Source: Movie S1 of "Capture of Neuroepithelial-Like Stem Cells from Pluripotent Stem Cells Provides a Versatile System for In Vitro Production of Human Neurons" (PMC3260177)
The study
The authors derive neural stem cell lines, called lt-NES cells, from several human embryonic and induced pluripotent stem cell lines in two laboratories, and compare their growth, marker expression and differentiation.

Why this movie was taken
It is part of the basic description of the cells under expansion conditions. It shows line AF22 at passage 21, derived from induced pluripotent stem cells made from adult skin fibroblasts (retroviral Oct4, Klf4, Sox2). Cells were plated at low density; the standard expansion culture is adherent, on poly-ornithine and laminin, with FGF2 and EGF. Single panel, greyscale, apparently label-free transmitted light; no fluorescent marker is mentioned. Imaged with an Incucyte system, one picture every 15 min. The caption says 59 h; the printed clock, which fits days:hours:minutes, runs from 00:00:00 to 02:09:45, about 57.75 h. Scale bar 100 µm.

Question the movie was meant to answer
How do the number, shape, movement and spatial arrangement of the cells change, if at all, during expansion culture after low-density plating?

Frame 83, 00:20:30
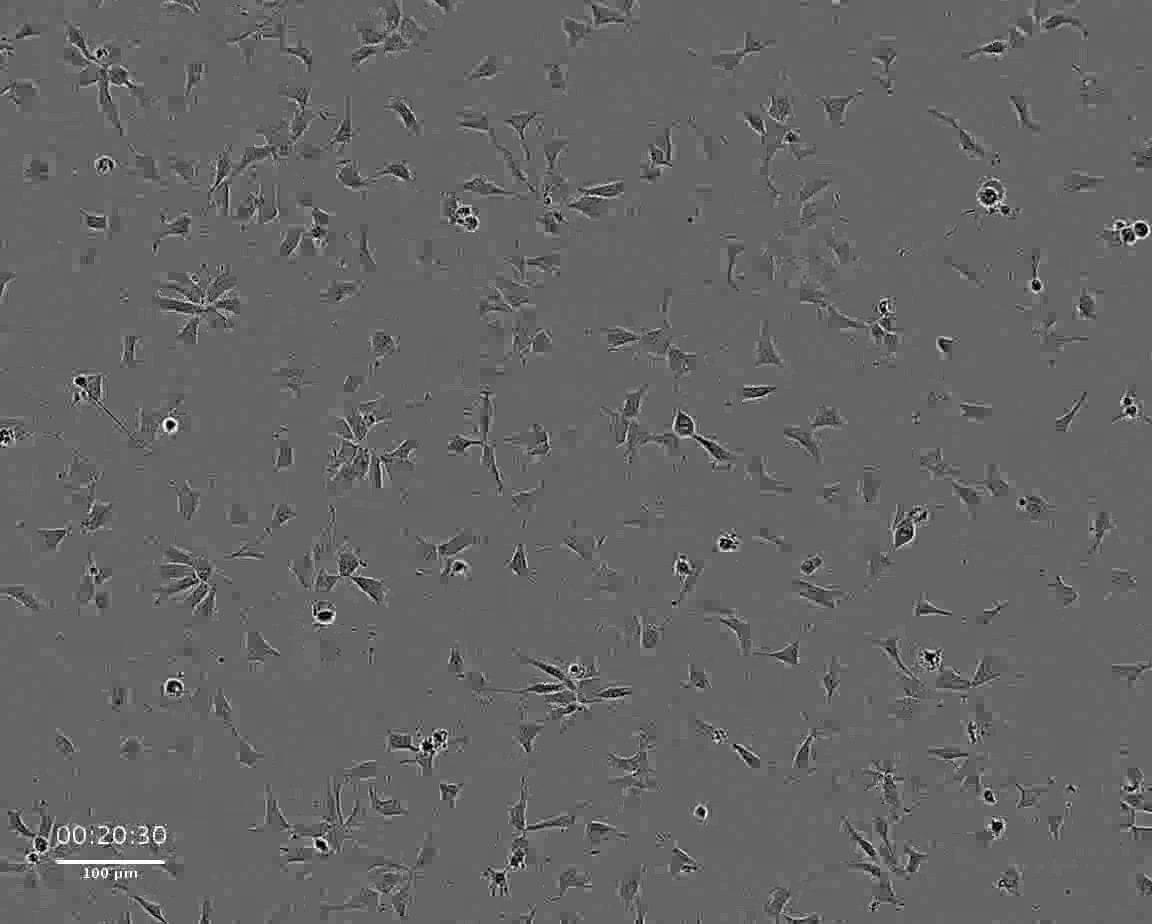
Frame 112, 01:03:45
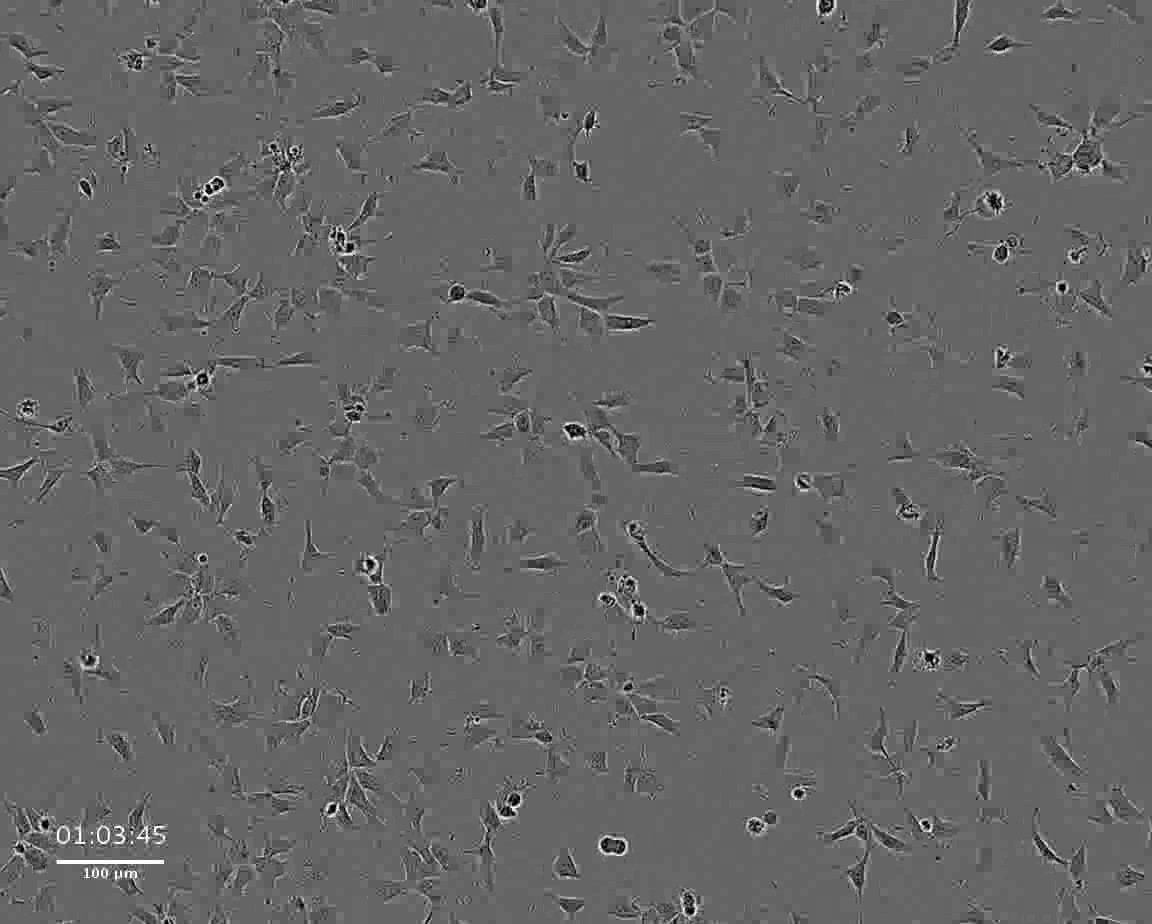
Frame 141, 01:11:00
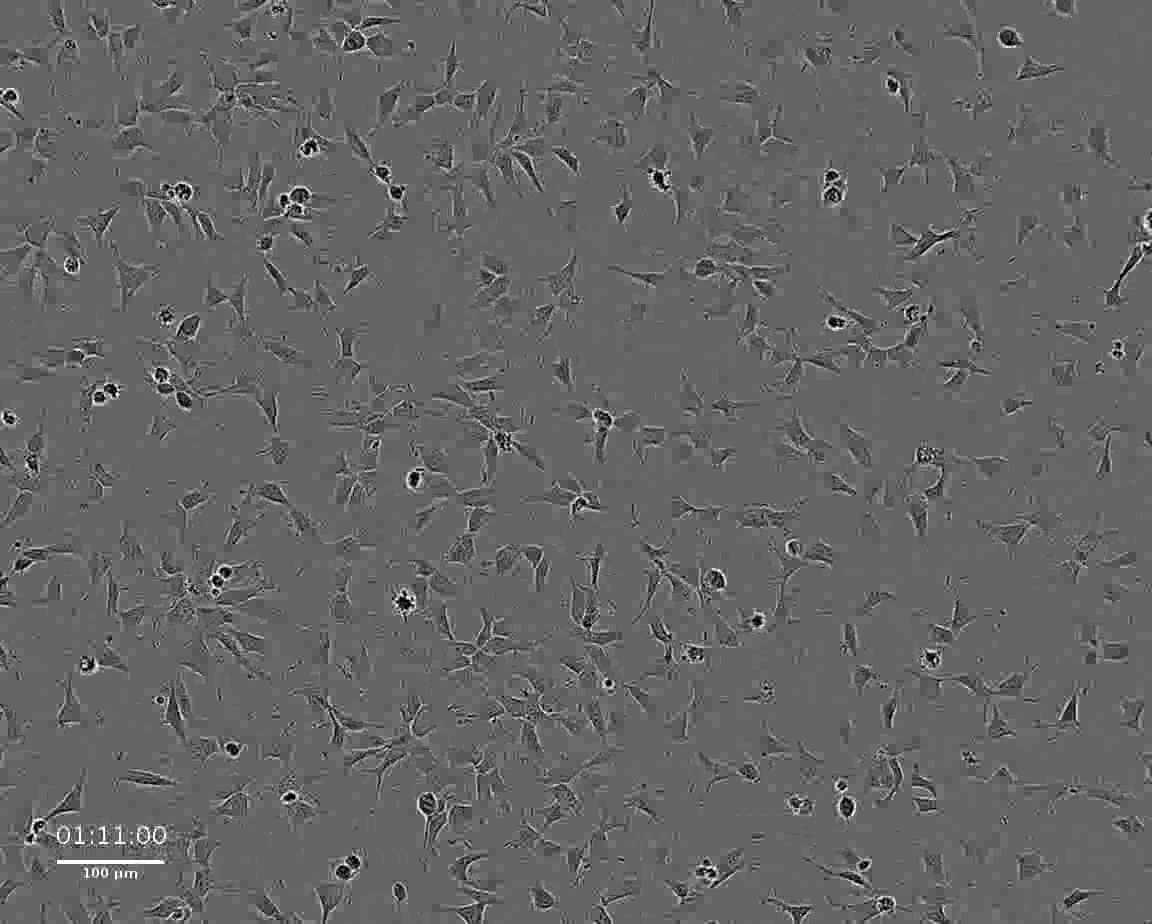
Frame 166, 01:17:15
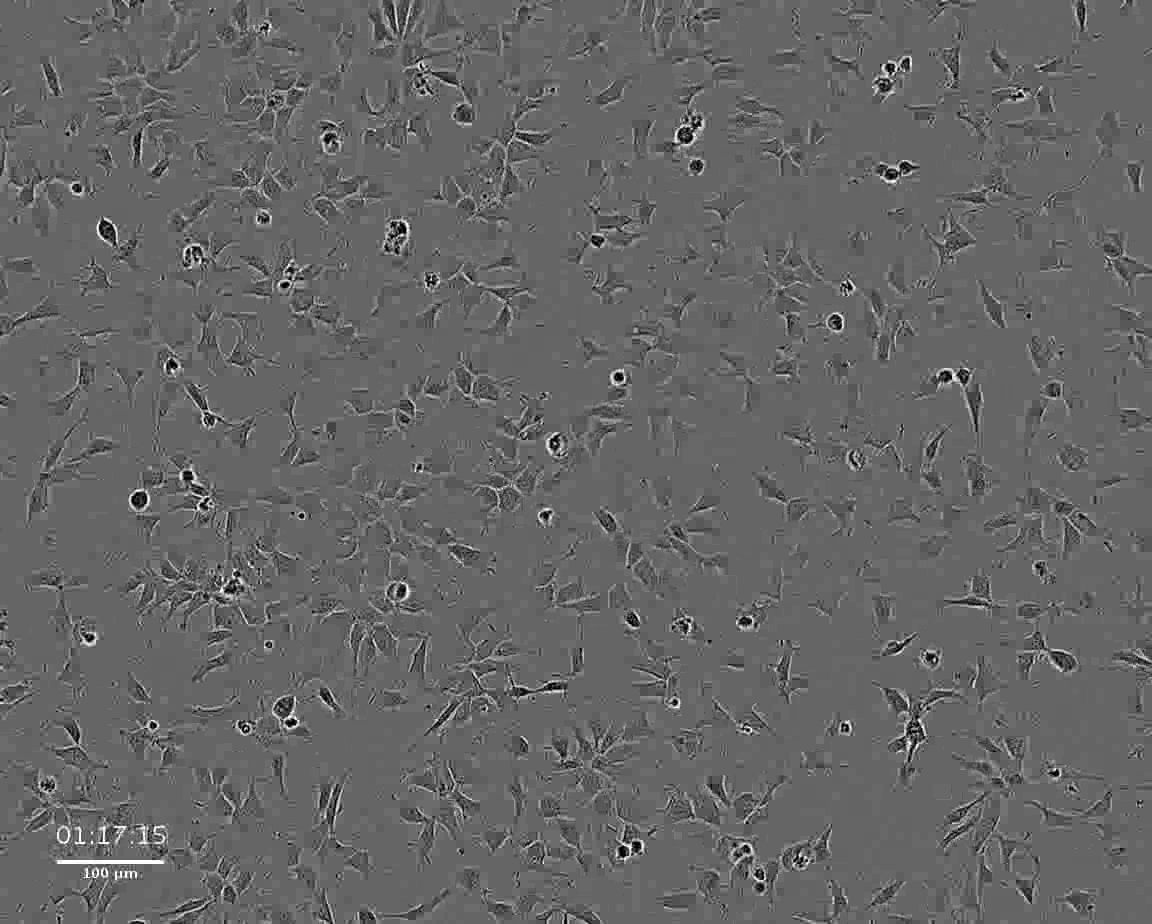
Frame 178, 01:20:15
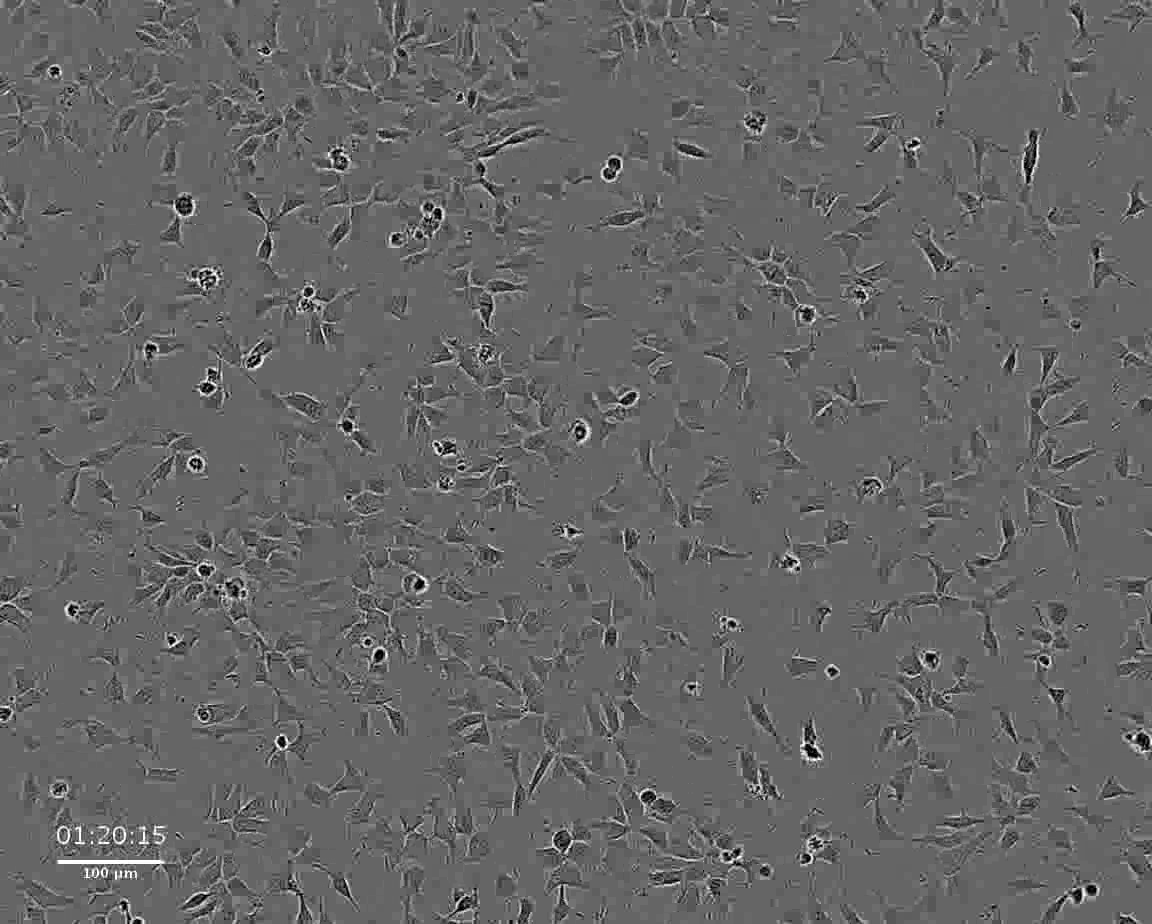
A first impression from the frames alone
A radial group travels and turns as one unit. Frames: a fan of elongated cells with a narrow common edge keeps its form while it moves about 100 µm and its cells swing through roughly a quarter turn between 01:03:45 and 01:11:00. It is clear in frame 133, one of the sharper frames. Other radial groups mostly dissolve or stay put. Knowledge: cells joined by cadherins can migrate collectively. Inference: a one-sided fan has unbalanced outward traction, so it could be self-propelled, whereas a symmetric star would balance its pulls and stay still. Group geometry would then decide whether a community is mobile or anchored. Continuous exchange of members could give the same appearance.

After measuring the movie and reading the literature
A partial neural rosette moves hub-first
In one culture of human neural stem cells, one fan of about four cells joined at a point travelled roughly 80 micrometres in about five hours with the joined point in front and the cell bodies trailing and swinging round, but the film does not show that this is a rule for such groups.

The first reader saw a fan of neural stem cells travel and turn as a unit, and proposed that outward pulling by its one-sided arms drives it. The movement is real in this one fan. The proposed drive is contradicted in its simple form, and no general rule is shown. Cause cannot be tested here: there is no junction, nuclear or force marker, and no second movie.

The field is steady to 0.3 pixel and the displacement appears in the sharp frames, so drift and compression do not explain it. The fan is the upper part of a star that splits by about frames 117-121. From frame 117 to 138 the hub moves 89 µm in 5.25 hours. The bodies go with it: their centroid moves about 81 µm, and patch matching on the arms alone gives about 64 µm from frame 119 to 138. The hub-to-body axis swings from 13-29 degrees to 83 and then partly back. Several arms persist as continuous bands, but identities are ambiguous at frames 123-126, and cells join and leave. So it is a persistent core and not a closed unit.

The informative point is direction. The arms point right and down while the group moves up, so the narrow shared end leads. Thirteen of 18 steps fit this and five do not. Pull from cells attached on the leading side is plausible but untested. ZO-1 at hubs in the paper's fixed cells suggests an apical front, also by inference.

Is it general? Early statistics looked strong, 20 of 22 asymmetric mobile tracks, but some of those tracks slide off their hubs, which creates the same sign. Measuring the bodies instead gave 12 of 18 hub-first, p 0.24, with mean speed along the arms weakly negative (p 0.016); over all 106 tracks the mean speed was nil (p 0.98). Asymmetry did not predict whole-track speed (p 0.54), though short windows hinted at it (p 0.015). The fan is rank 2 of 54 in mobility and was chosen for being striking.

The paper reports continuous rosette self-organisation with this movie and no rosette travel in the passages and Fig 1 that I read. The nearest opened work has neural progenitor clusters migrating with the tightly packed end in front, under a gradient; live human rosettes were described as stable in outline. What is left as new is a single hub-first partial rosette.

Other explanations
1. First reader: net outward pull of the one-sided arms propels the group. In this fan (1 of 1) the group moves opposite to its arms, so the simple form is contradicted. Pushing arms or bodies retracting toward the hub are not excluded. Asymmetry does not predict speed over whole tracks, rho 0.055, p 0.54, n=126; for it: lagged windows rho 0.155, p 0.015, n=246 non-independent windows, and asymmetric windows median 10.1 against 7.4 µm/h. Pulling model for this fan 5%; pushing or retraction 20%.
2. Continuous exchange of members. Against: continuous arm bands, bodies flow with the hub. For: ambiguous identities and changing edges. Full exchange 10%.
3. Undirected wandering of adherent cells, hub-first by chance. For: the fan was picked for being striking, and there is no significant general rule. 30%.
4. Drift or compression. Excluded as the main cause: shift at most 0.3 px, sharp frames agree.

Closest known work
Nearest: PMC12077783 (opened): clusters of about 10 Drosophila retinal progenitors migrate persistently up an FGF gradient, and in the model the tightly packed end leads. Same: small cohesive neural progenitor group, tight end first. Differs: imposed gradient, no rosette shape. Left as new: one human partial rosette going hub-first without an imposed gradient.
PMC4608579 (opened): live hESC rosettes; outlines 'remained stable in the culture dish'. Differs: larger rosettes that do not travel.
PMC7593581 (opened): live rosette formation and fission of radial domains. Differs: no travelling fan.
PMC9943890 (opened): spontaneous rotation of unconfined T84 clusters. Differs: disc rotation.
PMC10448396 (opened): review; no moving rosette in the passages read.
PMC10820872, PMC7688310 (not opened, abstracts): rosettes carried in the migrating lateral line primordium, in vivo, a guided large group.

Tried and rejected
General rule 'partial rosettes move hub-first': not established.
For: hub displacement against arm direction, 126 tracks, mean cosine -0.22, permutation p 0.0006; 20 of 22 asymmetric (>0.3) mobile (>30 µm) tracks.
Against: by eye several tracks slide off the true hub, which itself makes negative cosines; arms measured after the move gave a stronger effect (-0.26) than before it (-0.14, p 0.03); lagged windows mean cosine -0.09, p 0.057; other linking 12 of 18 forward and 10 of 15 backward.
Added test free of hub sliding, patch flow of arm bodies: all tracks 64 of 106 negative, p 0.041, but mean speed along arms -0.08 µm/h, p 0.98; asymmetric 28 of 46, p 0.18; asymmetric mobile 12 of 18, p 0.24, although mean speed along arms -2.6 µm/h, p 0.016. Patches still sit relative to the tracked hub, cut-offs were tried in a grid, and p values are uncorrected.
Automatic arm identity failed at f123-126.

